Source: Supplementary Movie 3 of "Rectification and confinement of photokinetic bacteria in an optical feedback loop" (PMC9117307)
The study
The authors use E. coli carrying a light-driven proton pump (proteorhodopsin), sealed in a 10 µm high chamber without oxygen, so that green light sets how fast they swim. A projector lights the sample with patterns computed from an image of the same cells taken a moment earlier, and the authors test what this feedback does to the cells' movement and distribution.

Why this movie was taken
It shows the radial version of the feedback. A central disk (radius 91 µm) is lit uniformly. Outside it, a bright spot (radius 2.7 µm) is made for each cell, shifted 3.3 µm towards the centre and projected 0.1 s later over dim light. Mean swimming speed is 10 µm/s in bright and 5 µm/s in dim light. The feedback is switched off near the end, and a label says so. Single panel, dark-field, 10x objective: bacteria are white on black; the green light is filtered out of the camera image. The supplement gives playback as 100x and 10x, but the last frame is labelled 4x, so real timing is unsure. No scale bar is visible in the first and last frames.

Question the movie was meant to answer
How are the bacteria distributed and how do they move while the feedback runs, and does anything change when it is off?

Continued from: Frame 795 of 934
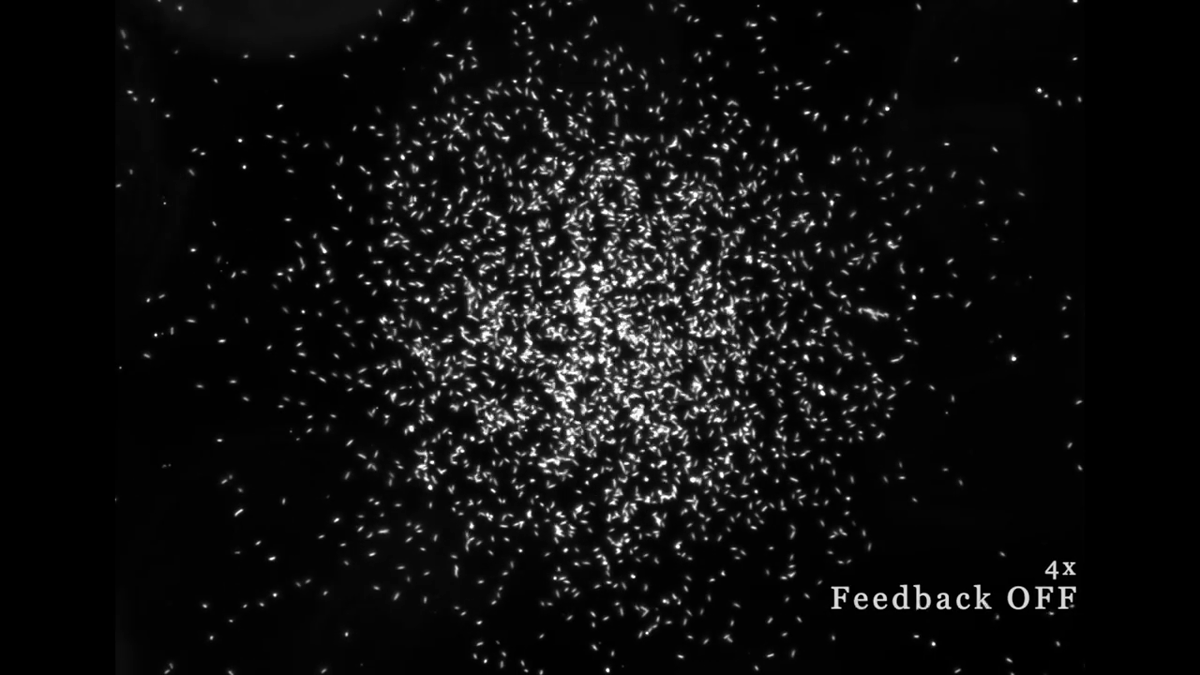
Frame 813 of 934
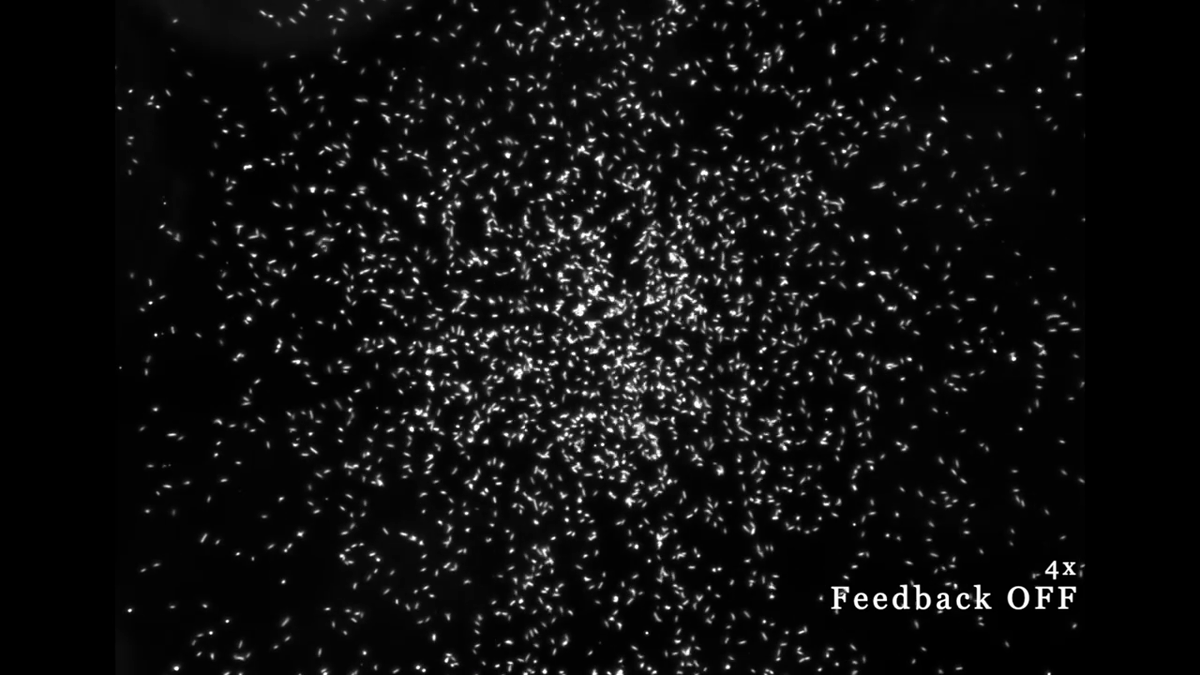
The E. coli swarm keeps dispersing now that nothing favours inward swimming: the core loses cells throughout, not only at its rim, while the outskirts fill on every side until cells reach the limits of the field. The old rim is gone, leaving a broad heap that is still densest near the middle. Thinning is steady, with no rebound; most dense patches in the core soon break up, though one small clump persists near the centre.

The first escapers travel nearly straight. In the outskirts most moving cells head outward, and rods there tend to lie along the radius, while inside the core they still point every way. This is how persistent swimmers released from a crowd should behave: those that happened to point outward leave first, and only later should turning mix the headings into ordinary diffusion. If the disk were still lit brighter than its surroundings, it should eventually become sparser than they are. No such hollow is visible, so the light is probably now uniform, though it may be too early to tell. The continued spread implies that proteorhodopsin, or another energy source, still powers the motors; what the feedback supplied was the directional bias, not motility itself.

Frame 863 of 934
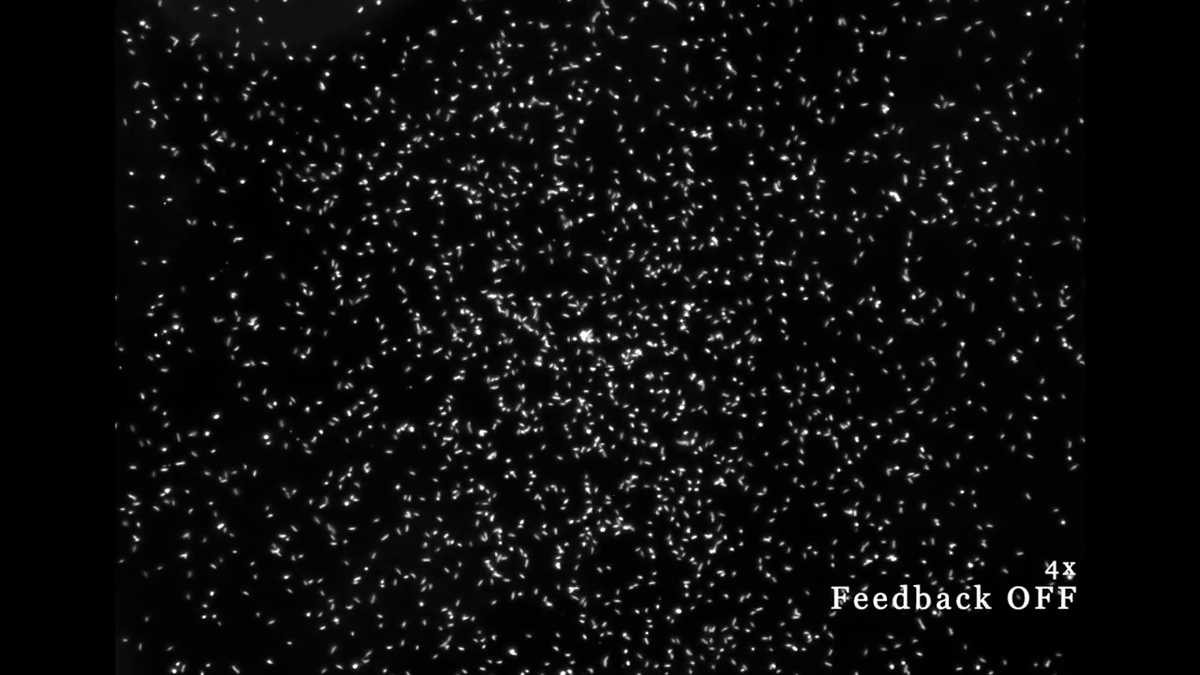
The E. coli population is relaxing towards the scattered state in which the movie began. The core has lost much of its remaining excess and now blends into outskirts populated out to the limits of the field, though it is still about twice as dense as they are. Most of the core's thinning comes in the first half of the interval and then slows, as expected once headings randomize: net outflow weakens as the density difference that drives it flattens. The radial alignment of rods in the outskirts fades over the same period, so the straight outward rush is giving way to random spreading. About a fifth of the cells leave view, probably by swimming out of the field.

The former disk still shows no hollow, which strengthens the case for uniform light on proteorhodopsin.

The small clump near the centre persists, drifting only slowly while its neighbours disperse. It is probably a few cells stuck together, and is far too small to explain the swarm.

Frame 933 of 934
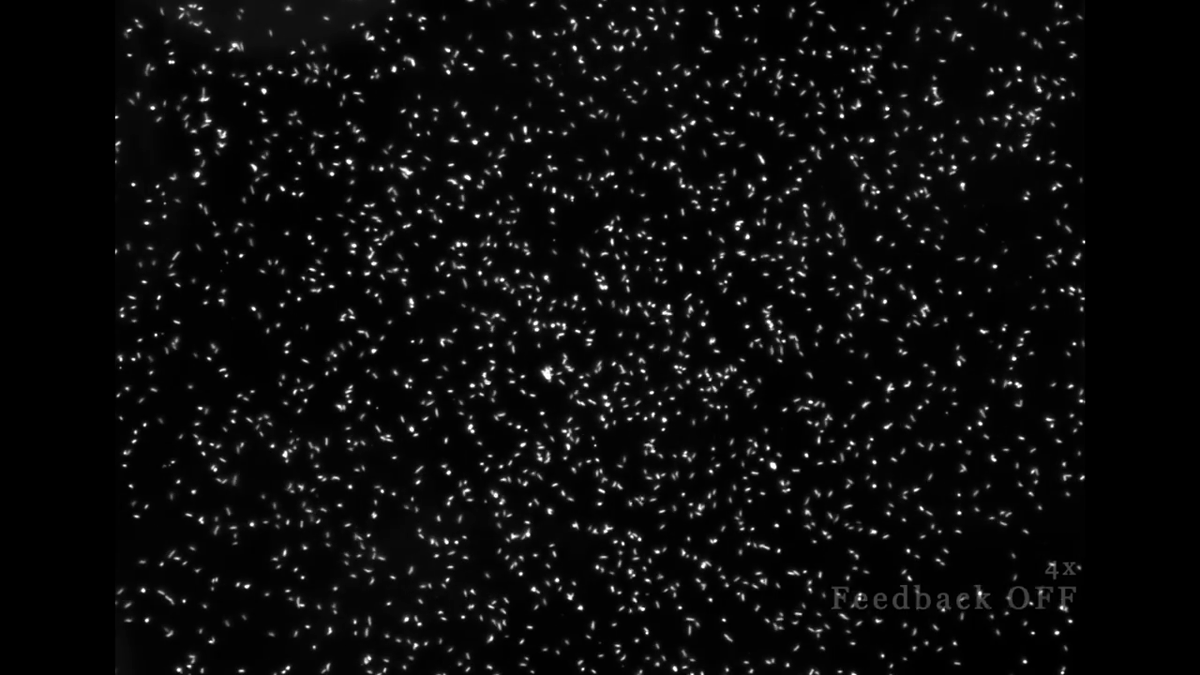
The E. coli population has largely forgotten the disk: the central surplus keeps shrinking slowly and cells now occupy the whole field, but the middle is still about one and a half times as dense as the margins, and more cells are in view than at the start. This slow last phase is expected of randomly turning swimmers, because evening out the broadest density differences takes longest. Cells still swim, now with the same step length inward, outward and sideways, and rods point nearly every way. Their motors are therefore still powered, but without the inward advantage seen during assembly.

The former disk is still no sparser than its surroundings, as expected if proteorhodopsin now receives similar light everywhere.

The small central clump stays together while drifting, so it is probably mutually attached cells pushed about by swimmers, not cells fixed to glass.

Over the whole movie, cells gathered and stayed gathered only while feedback ran, then dispersed. This supports a maintained speed bias towards the centre, without steering or lasting attraction, although the switch-off was shown only once here.

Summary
Proteorhodopsin pumps protons out of these oxygen-starved E. coli in green light, and the returning flow turns their flagellar motors, so light sets speed but not heading. A bright spot just inward of each cell speeds up inward swimmers and leaves outward ones slow, giving net drift without steering. Real times are uncertain, so I use frame numbers.

The cells begin scattered (frame 1). By frame 79 they have gathered into a graded central crowd, mostly from the visible surroundings. The core then roughly doubles in density by about frame 250, mostly with cells from beyond the field, and levels off, while later arrivals widen the fringe. From about frame 543 to 785 the crowd is near a dynamic steady state: patches form and dissolve and rods point every way, while the outline nearly persists. Feedback stops at about frame 786. Outward-pointing cells leave first, almost straight (795–813), then spreading becomes random and slows. At frame 933 cells fill the field, with the middle still about 1.6 times as dense as the margins.

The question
While feedback runs, the bacteria accumulate in a broad, roughly round central disk with a diffuse rim and sparse surroundings (frames 307 and 631), and keep rearranging inside it. During assembly (frames 13–75), cells outside the core cover about twice as much distance per step inward as outward, matching the intended 10 and 5 µm/s. When feedback is off, the disk disperses (frames 795 to 933). Fast outward swimmers at first dominate the outskirts, and by frames 850–933 steps are equal in all directions. So both distribution and movement change with feedback. Assembly up to about frame 147 and dispersal both carry the 4x label: the core falls to half its density in about 30 frames but took about 90 to fill to that level, as expected if drift is much slower than swimming. Limits: the light is not visible, the speed bias could not be checked in the 10x-labelled stretch because cells move too far between frames, and the switch-off happens once here, although the paper's Movie 2 also shows a crowd dispersing when its feedback stops.

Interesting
First, the total brightness of cells in view about doubles during feedback (frames 1 to 773), with no change in cell size seen. The lit field probably captures swimmers wandering in from outside, depleting a larger reservoir. I am confident of the increase, less of the cause; division could contribute. Image beyond the field and measure division in uniform light.

Second, from about frame 250 the core hardly gets denser while the fringe keeps growing. If neighbours' spots overlap, outward swimmers at a crowded rim would be sped up too, weakening the inward bias. I am fairly sure of the pattern, unsure of the cause; cells obstructing each other is an alternative. Measure inward and outward speeds at the rim at increasing cell numbers, with wide and narrow spots.

Third, crowded rods show no common heading, yet after switch-off the rods outside the old rim line up along the radius for a while (frames 795–825). Nothing needs to turn them: straight swimmers leaving a crowd sort themselves by heading. I am confident of the alignment. Compare smooth-swimming and tumbling strains; tumblers should lose it sooner.

